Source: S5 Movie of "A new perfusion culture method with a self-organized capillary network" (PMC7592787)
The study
The authors grow human umbilical vein endothelial cells (HUVECs) in a fibrin/collagen gel in a glass-bottom dish split by a glass separator, with human lung fibroblasts in a separate gel at the dish edge. After about a week the HUVECs form a network of vessels with lumens. The network is cut open on both sides, and a difference in medium level between the two wells drives medium through it, without a pump.

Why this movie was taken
It follows one region of the network that receives flow during long-term culture; a companion movie follows a region without flow. It is a single greyscale panel, one frame per day for 30 days (31 frames). The paper uses RFP-labelled HUVECs for visualization, so the signal is probably RFP, but the caption does not name the marker. Images from different days were aligned by software. No clock or scale bar is visible; the related figure has a 500 µm scale bar. The paper does not identify the dark vertical band.

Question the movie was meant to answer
What happens to the shape and size of vessels exposed to flow over several weeks?

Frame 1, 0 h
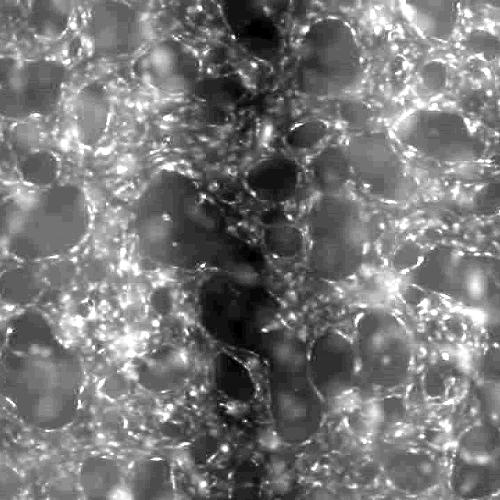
This is a human capillary plexus that HUVECs built themselves in a fibrin/collagen gel, probably helped by growth factors and matrix proteins from the separate lung fibroblasts, as in other co-cultures. Endothelial cells join into tubes with shared lumens, and medium driven by the level difference now exerts shear stress on their inner surface. In other systems, endothelial cells sense shear through junctional complexes containing PECAM-1 and VE-cadherin, then align, adjust vessel diameter, and keep or prune branches. The experiment asks whether weeks of perfusion remodel this network in that way.

At day 0 the plexus is dense and highly interconnected. The bright, speckled lanes are most likely labelled endothelium, seen through the upper and lower vessel walls. The dark rounded areas they encircle are probably gel islands between vessels rather than lumens. Thin bright rims would then be side walls viewed edge-on, and the narrow partition between two neighbouring islands in the close-up could be a slender vessel segment. Islands range from tiny to broad, and vessel widths vary with no clear dominant channel, so the network still resembles a primitive plexus. Signal is weaker along the unidentified central band, so dimness there need not mean fewer cells. Flow itself cannot be seen here.

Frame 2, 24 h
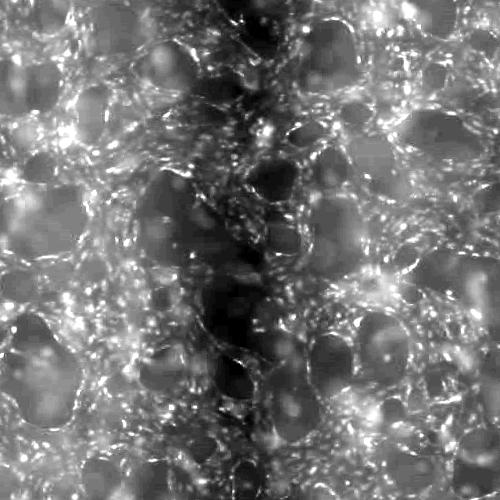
The plexus keeps its architecture through the first day while the endothelial cells within it rearrange. Nearly every gel island can be matched to its day-0 position and outline, so vessels have neither widened nor closed on a large scale. The bright speckles in the vessel walls, however, form a different pattern. Cells are probably migrating and changing shape within an intact lining, although one frame per day cannot track individual cells. In the lane above the large central island, some speckles now look like longer streaks along the lane. That could be early alignment with flow, but similar streaks were there at day 0 and flow direction is unknown.

The thin bridge between the large central island and the one below it has lost much of its sharp bright line. This may be a slender segment thinning before pruning, or simply a focus shift; later days must decide. Large-scale remodelling, if it comes, takes longer than a day.

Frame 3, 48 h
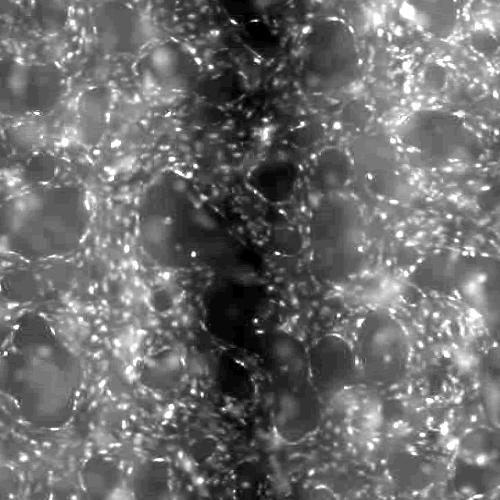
The endothelial cells keep reshuffling within vessels whose layout still holds. Most gel islands and lanes match day 1, but the speckles along the walls form a new pattern. A bright spot inside the large central island has barely moved, so poor image registration is unlikely to explain the change.

In the lane between that island and its large left-hand neighbour, the patchy clumps of yesterday have given way to smaller, more evenly spread spots, several of them drawn out along the lane. The cells there may be spreading into a more uniform lining and beginning to align. The streaks in the lane above the island have instead broken into dots, so they do not support a network-wide response to shear.

At the foot of the first lane, a small pale island has become harder to distinguish. Endothelium may be covering it as adjoining vessels merge, but rims elsewhere have sharpened or faded, so focus could explain this. The slender bridge remains faint, leaving pruning unproven.

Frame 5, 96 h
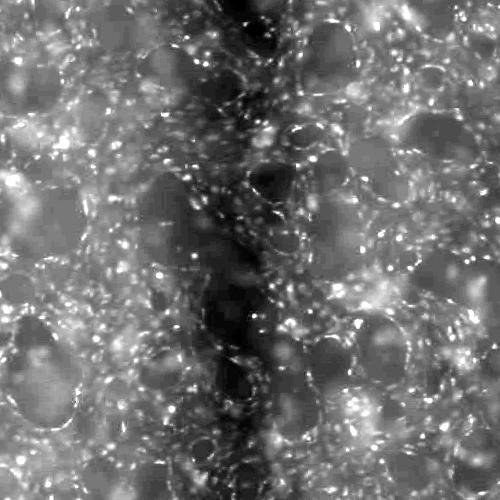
The endothelial cells keep rearranging inside a plexus whose large vessels hold their course: the major gel islands still match their day-2 positions, so four days bring no clear general widening or pruning. Many wall speckles were drawn out along the lanes at day 3, especially between the islands on the right, but by day 4 they are rounder and sparser against more haze. Cells could have retracted or been lost, but softer rims in many places make a focus shift the simpler explanation.

The alignment suggested at day 2 in the lane left of the large central island is still there at day 3 but gone at day 4, so it is not evidence of a stable shear response.

A small ring beside the left tip of the right-hand island, indistinct at day 2, is clearer at day 3. A dark gel spot already lay there at days 0 and 1, so this is an existing pillar whose endothelial rim has come into focus, not a vessel being split. The slender bridge remains unresolved, although a thin line of wall still leads toward it from the left-hand lane.

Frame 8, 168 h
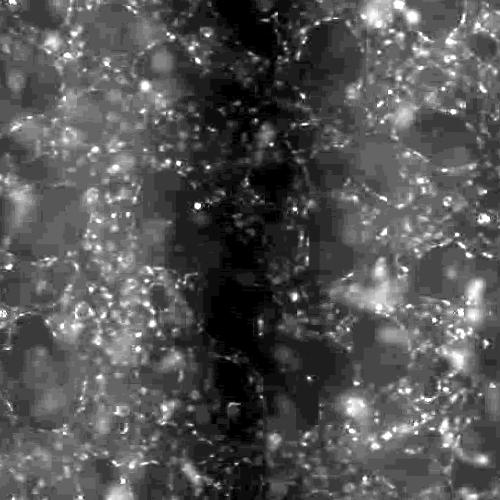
The endothelium keeps its broad lanes densely lined through day 7, while its thinnest walls become hard to see. In the lower right, two narrow partitions beside a small island still carry chains of bright wall at day 5, break up at day 6 and are mostly invisible at day 7, so that adjoining islands look almost continuous.

Pruning could produce this: in mouse retina and zebrafish, endothelial cells migrate out of poorly perfused segments into better-perfused neighbours, usually without dying (PMC4401640). But the fading is not confined to slender segments. The whole field loses about a quarter of its brightness between days 5 and 7 and the image turns coarse, which would hide thin, dim walls first and spare bright cell bodies. Vessel loss cannot be claimed from this one day.

The larger islands keep their places, so the main vessels hold. Several small ringed islands become indistinct, including the pillar beside the right-hand island. A chain of spots still leads from the left-hand lane toward the slender central bridge, so its loss is not settled; the dark band hides the rest.

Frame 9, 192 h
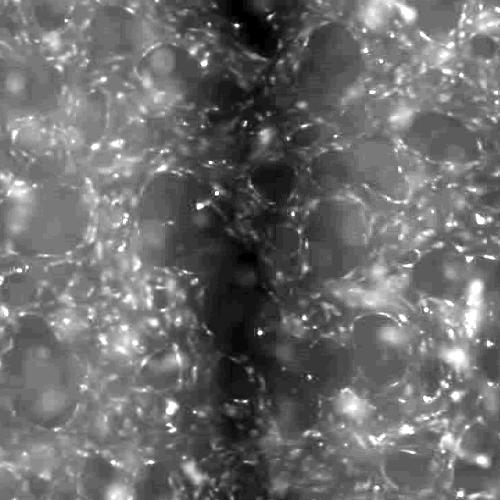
The endothelium shows a continuous lining around many gel islands at day 8. Smooth, closed rims reappear around the large left island, the paired islands right of the dark band and a small island at lower left, and the lower-right island regains a distinct, curved border where its wall had been. A broad rebuilding of walls in their old positions within one day is unlikely, so most of the day-7 fading was a loss of signal and image detail, and the plexus was probably intact throughout.

In the lane between the large left and central islands, rounded spots have given way to elongated patches, several lying along the vessel margins. Endothelial cells there may have spread and aligned along the wall, perhaps under shear, but focus affects their apparent shape and earlier alignment did not last. The lane's width and the lower-right island's size are close to those of day 0, so eight days give no clear evidence of general widening or regression.

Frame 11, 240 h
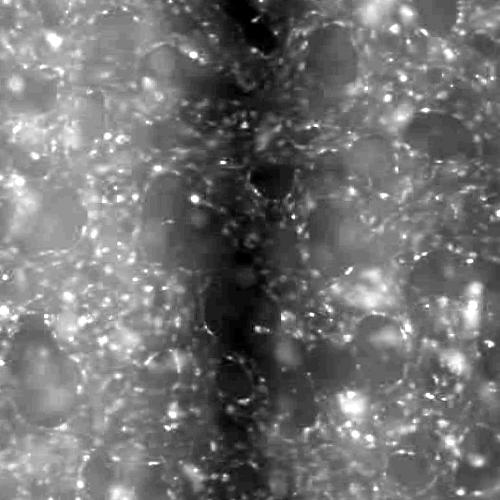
The endothelium begins to take ground from the gel at the edges of some islands, a first hint of vessel widening. By day 10 the small dark island covers about four-fifths of its day-0 area and the uppermost island right of the dark band nearly nine-tenths, while the lower island there loses its right-hand border beneath speckled endothelium. The lower-right island and the lane between the large left and central islands have changed little. Marks embedded in the gel keep their mutual distances to within about three percent, so neither misregistration nor shrinkage of the whole gel explains the change. In other systems, altered shear makes vessels adjust their lumen diameter (PMC4337723); that could be starting here, though many rims are soft and a different focal plane through a curved pillar would also change its apparent size.

Below the central island, the slender double-walled segment that arched over an oval island has become a ring around it, and its link to the left-hand lane is no longer visible, perhaps a local loss.

Day 8's elongated patches in the left-central lane were rounded again at day 9 and stayed so, which argues against stable alignment there.

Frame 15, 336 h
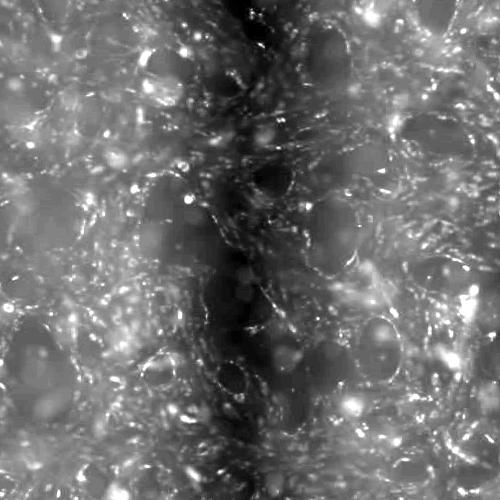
The vessels are now widening on the right and across the dark band as endothelium advances on the gel. By day 14 the lower-right island is down to about three-quarters of its day-0 area and the small dark island to about two-thirds. A bright speck fixed in the gel of the lower-right island stays put while the right and lower walls move toward it, so a different focal plane or a drifting image does not explain the shrinkage. The lower island right of the band, which regains a closed border at day 14, is smaller too. Perfused vessels of another HUVEC co-culture also grow wider than static ones (PMC10745711), so shear-driven outward remodelling is the likeliest cause, although flow is not visible here.

The endothelial cells also become elongated and locally parallel. From about day 12, and most clearly at day 14, spots in the lane crossing the dark band above the small dark island give way to streaks along it, short oblique files appear on the central island's right flank, and streaks curve between the right-hand islands. HUVECs align with flow within a range of shear (PMC4337723); gel edges could guide them as well. The lane between the large left and central islands still holds mostly rounded spots, so the response is regional.

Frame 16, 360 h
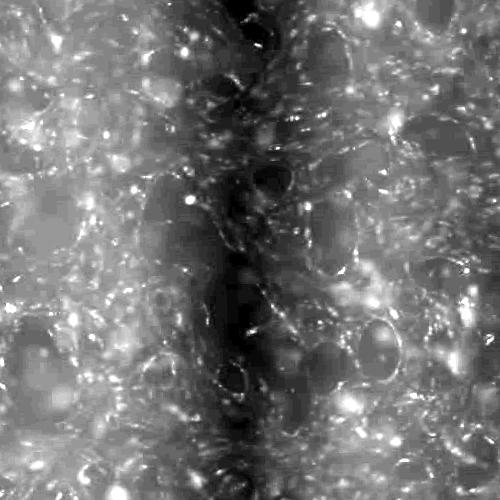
The endothelium keeps part of its regional alignment for another day, making this more persistent than the earlier, short-lived episodes. In the lane crossing the dark band above the small dark island, cells still form streaks and rows along the lane, and those bordering the pale island to its right now make a more continuous oblique line. The oblique files on the central island's right flank also hold. Cells there are probably keeping a shared axis, perhaps set by shear, although the gel edge could also guide them.

Between the right-hand islands, the curved streaks of day 14 have become shorter and blurrier, while keeping roughly the same direction. Cells may have shortened or rearranged, but softer focus is as likely. The lower island right of the band has a broken lower border, while the lower-right island keeps a smooth, closed rim that now encloses only about seven-tenths of its day-0 area. One day adds little, but the shrinkage of the gel islands continues, so the vessels around them are still slowly widening.

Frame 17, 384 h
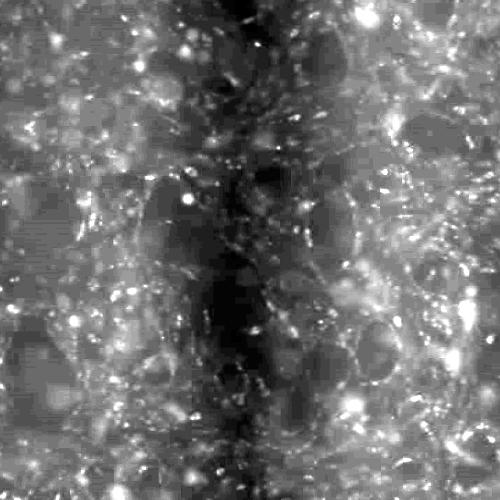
The endothelial cells keep reshuffling within vessels that hold their course, and local alignment shifts from place to place. In the lane between the large left and central islands, which held mostly rounded spots at day 14, a few cells at the left island's margin now form short parallel bars along the vessel, and the facing wall of the central island is a more continuous line. Cells there are probably stretching along the wall, perhaps under shear, but a similar look at day 8 was gone a day later.

The lane crossing the dark band moves the other way: its rows are shorter and sparser, so the alignment I called more persistent at day 15 is weakening or less well focused. Between the right-hand islands, oblique streaks are brighter again, suggesting that their day-15 blurring was mostly focus.

The small dark island and the smooth-rimmed island at lower right lose parts of their bright borders without a sudden change in outline, so defocus is likelier than wall loss. Both are by now only about three-fifths to two-thirds of their day-0 area, so the vessels beside them have widened slowly, too little to see from one day to the next.

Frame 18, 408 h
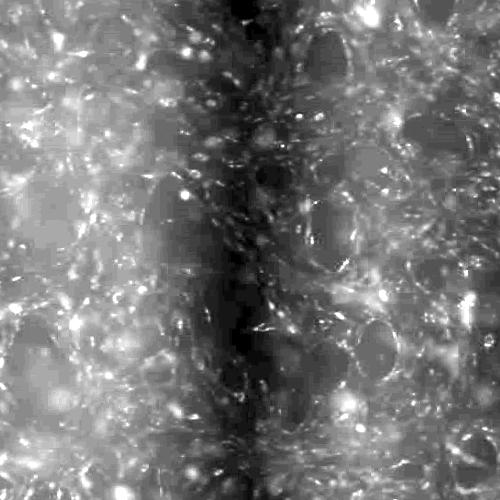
The endothelium still lines its gel islands at day 17, and the walls that seemed to lose signal yesterday are back. The smooth-rimmed island at lower right again has an almost closed border, and the lower island of the pair right of the dark band is edged along both sides and its lower end. The walls return close to where they were a day ago, which supports yesterday's reading of defocus rather than wall loss and regrowth. Compared with day 0, though, both islands have shrunk to about two-thirds of their area, and the lane between the large left and central islands is about a fifth wider, so the vessels have slowly gained room from the gel.

In that lane, the parallel bars have become thicker, irregular patches still strung along the left island's margin, while the central island's wall line is reduced to fragments. Cells there are probably shifting or changing shape along the wall, so alignment has again not stabilised. Short oblique streaks beside the central island, within the dark band, hold the direction of the files seen there since day 14.

Haze rises on the left even over gel islands, so it does not indicate more endothelium.

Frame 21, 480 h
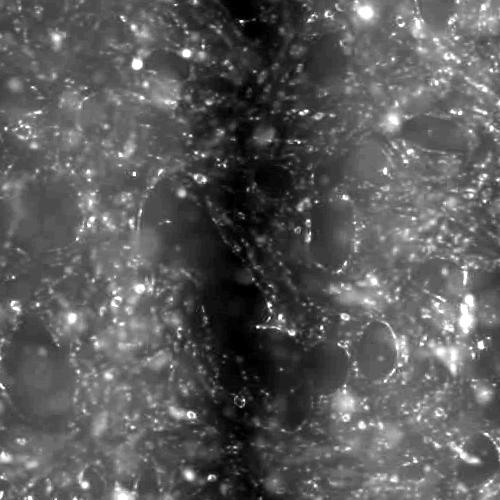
The endothelial cells along the right flank of the central island are holding a shared axis. The short oblique streaks there become longer parallel files by day 18, persist at day 19, and at day 20 shrink to beads that still line up along the island's edge. This supports true alignment more than better focus alone, probably under shear, although the gel edge could guide the cells too. Similar files beside the upper right-hand island at days 18–19 are shorter and fainter by day 20.

In the lane between the large left and central islands, the bright patches at the left margin keep their oblique course until day 19, then break into rounded spots and small rings. Cells may be rounding or detaching, but similar rings appear across the field, so defocus is plausible. Haze drops sharply at day 20 while wall speckles persist, so the dimming is not endothelial loss.

The sharp rims of these days show how far the vessels have widened. The lower-right island and the lower island right of the band now cover about three-fifths of their day-0 areas, although the speck in the lower-right gel remains in focus and in place. The upper right-hand island is becoming flatter along the direction of the neighbouring streaks.

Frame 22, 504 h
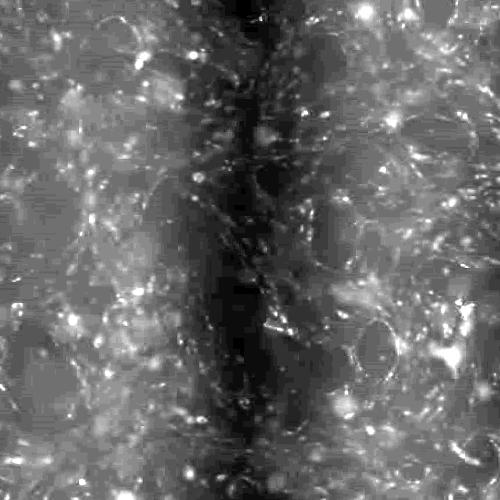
The endothelial cells beside the central island keep their shared axis into day 21. The files along its right flank are fainter and more broken, but they still follow the same oblique course to the bright cells at its lower end, so this is now the longest-lasting local alignment. Shear or guidance by the gel edge could maintain it.

In the lane between the large left and central islands, most of day 20's small rings are gone, and short oblique patches again line the left island's margin. Such a quick reversal across many cells favours defocus over the rounding or detachment I considered yesterday. Fine wall speckles are sparser at lower left, but haze has risen and the image is coarser, so cell loss cannot be inferred.

The central island's left rim fades, while the smooth-rimmed island at lower right stays enclosed by endothelium. Its outline hardly differs from yesterday's, but it is a little over half its day-0 area, so the surrounding vessels keep the width they have gained.

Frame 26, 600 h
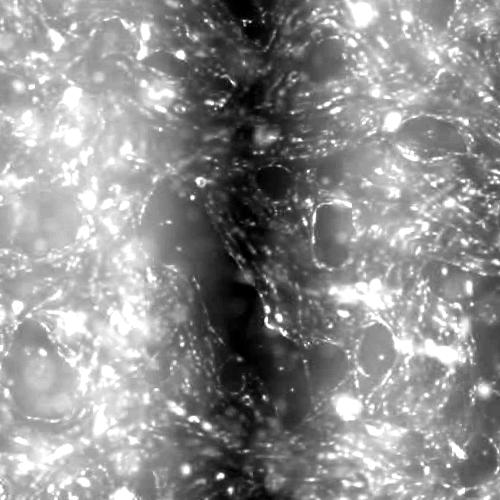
The endothelial cells now lie in parallel files along several lanes, the most extensive alignment so far. The files on the central island's right flank persist through days 22–24, though blurrier at day 23, and by day 25 form long, nearly continuous rows. Others follow its lower left margin, cross the dark band above the small dark island and curve between the right-hand islands. Shear probably helps maintain this order, with gel edges also guiding cells, but left-hand lanes still hold mostly rounded clumps.

Part of the apparent jump at day 25 comes from a brighter, sharper image. In that view bright wall spots are about as numerous as at day 0, so their thinning on duller days need not mean that cells were lost.

The clear rims also show that the vessels have widened: the lower-right island is down to about half its day-0 area and the lower island right of the band to less than three-fifths, while the gel speck inside the former has not moved. Endothelium now fills a broad lane beside the central island where small islands stood in the first days. No bright partition crosses the central island where the slender bridge lay, favouring its loss, although the band limits certainty.

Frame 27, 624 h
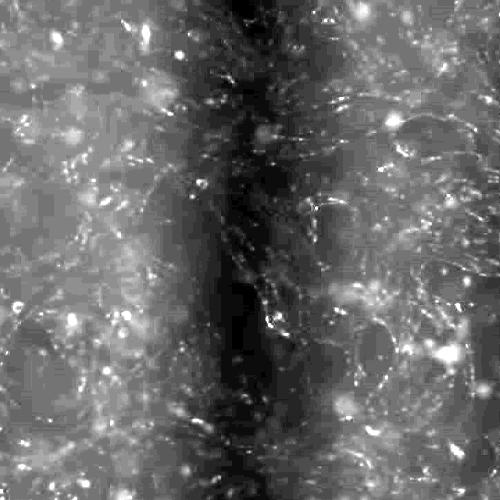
The endothelial cells keep their most durable alignment through day 26, although far less of the lining is visible. On the central island's right flank, broken oblique files still run down to the bright cells at its lower end, and short streaks to the right of the lane above the small dark island hold yesterday's direction. A shared axis that outlasts such a large drop in signal is probably real cell order, set by shear, the gel edge or both.

Other walls seem to recede: the file along the central island's lower left margin and the rim of the small dark island are nearly gone, and the island right of the band keeps mainly its upper and left borders. Because the whole image is dimmer and coarser within one day, and similar rims have returned before, this does not show cell death or regression. The left-hand lanes' large clumps shrink to small spots and rings, so glare probably exaggerated their size at day 25. The lower-right island, still traceable, keeps the reduced outline of day 25, about half its day-0 area, so the vessels around it remain widened.

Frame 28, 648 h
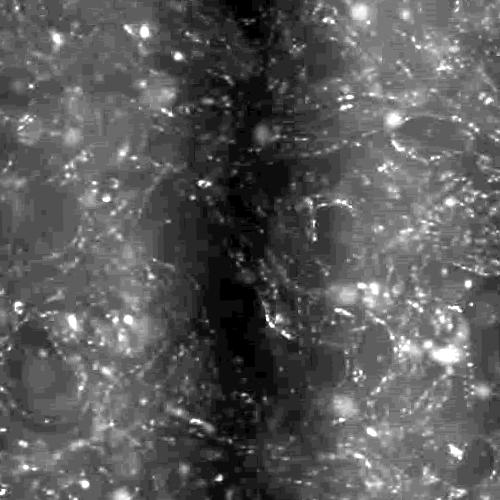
The endothelium again encloses several gel islands at day 27, which supports reading yesterday's losses as optical. Haze falls on the left, and fragments of wall return along the central island's lower left margin and the lower curve of its large left neighbour. The upper right-hand island regains a beaded lower border. These walls reappear where they stood two days ago, so they are not new vessels; the islands on the right keep the reduced size they had reached by day 25.

In the lane between the large left and central islands, two short parallel bars give way to a round spot and a small ring, so cell orientation there remains unstable or focus-dependent. Across the dark band, by contrast, cells above the small dark island form a longer oblique row reaching toward the upper right-hand island. On the central island's right flank, the upper files break into clumps, while the lower end keeps its line. Shear may favour these recurring axes, but their persistence at island margins also fits guidance by the gel edge.

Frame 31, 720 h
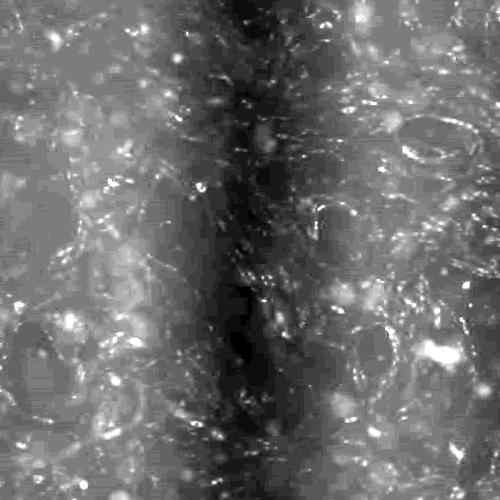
The endothelial cells still line an open plexus at day 30, and its vessels on the right and across the dark band end clearly wider than they began. The lower-right island finishes at about half its day-0 area; the lower island right of the band, though less completely outlined, is also much smaller. The upper right-hand island, almost fully rimmed, is about a fifth smaller and flatter. The large lower-left island has changed much less, so the gain is uneven.

Along the large left island's right margin, cells form a beaded file that holds through days 29 and 30, a late sign of order in a lane that mostly held rounded clumps. The line at the lower end of the central island's right flank is strong at day 28 but broken into clumps from day 29, and the row above the small dark island fragments, yet the cells keep roughly the same axes. In the lanes crossing the band near the lower edge, cells are as parallel as at any time.

Over 30 days the main vessels persist and widen, while many small gel islands disappear between them. Flow is a likely cause. In the companion region without flow, vessels instead break into separate pieces.

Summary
In this plexus, endothelial cells line interconnected vessels around islands of gel, and medium driven by a level difference should exert shear on that lining; flow itself is not visible. At day 0 the network is dense, with many islands, large and small. Over about the first eight days the cells rearrange within a nearly fixed layout. Thin walls fade at day 7 and are back at day 8, so that fading was mostly optical.

From about day 10 the endothelium gains ground on the gel. Islands on the right and in the dark band shrink steadily: the lower-right one falls to about three-quarters of its day-0 area by day 14, three-fifths by day 20 and half by day 25, then holds. Many small islands vanish, so neighbouring vessels merge into broader lanes. From about days 12–14 cells become elongated and parallel, first across the dark band and beside the central island, then more widely on the right. Individual files come and go, and those beside the central island break into clumps by day 29, but order in the band stays above chance to day 30. The left-hand lanes show little of it.

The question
Vessels exposed to flow persist for 30 days, keep their course, and many of them widen. The gel islands right of the band end between about half and four-fifths of their starting area, and the lane between the large left and central islands is at least a fifth wider from about day 17. Marks embedded in the gel keep their spacing to within about four percent, and one inside the lower-right island stays sharp while the walls close in on it, so drift, focus or shrinkage of the whole gel cannot account for this. The large lower-left island changes little, so the response is uneven. In the companion region without flow, vessels become disconnected and dwindle to isolated pieces. That supports a role for flow, although that region began sparser. Lumens are not seen in cross-section, so lumen diameter itself is inferred.

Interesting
First, the network may be changing by coalescence. In the chick chorioallantoic membrane, preferred flow paths enlarge as capillaries merge and the tissue pillars between them are eliminated, the reverse of splitting (PMC8669669). Here small gel islands disappear and larger ones shrink while the vessels stay connected. I am fairly confident of the shrinkage, less so of how the gel goes. Daily confocal stacks with labelled fibrin, with and without protease inhibitors, would separate digestion from displacement.

Second, widening and alignment are both strongest on the right and in the band, and the upper right-hand island flattens along the neighbouring streaks. In the chick membrane, pillars lie along the axis of the dominant vessel (PMC2911408), and HUVECs align only within a range of shear (PMC4337723). Uneven flow could therefore explain both patterns, but gel edges may also guide cells, and the hazier left side is harder to read. Bead tracking, then stopping or reversing flow, would test this.

Third, the fine wall speckle looks sparser after the first week, yet the bright image of day 25 shows about as many spots as day 0. Much of the apparent thinning is probably dimness, so large cell loss is not supported, though a brighter image also makes faint spots easier to count. A compact bright body near the lower-right island enlarges by day 30 and may be collected cells or debris. Nuclear counts with proliferation and death markers would settle this.

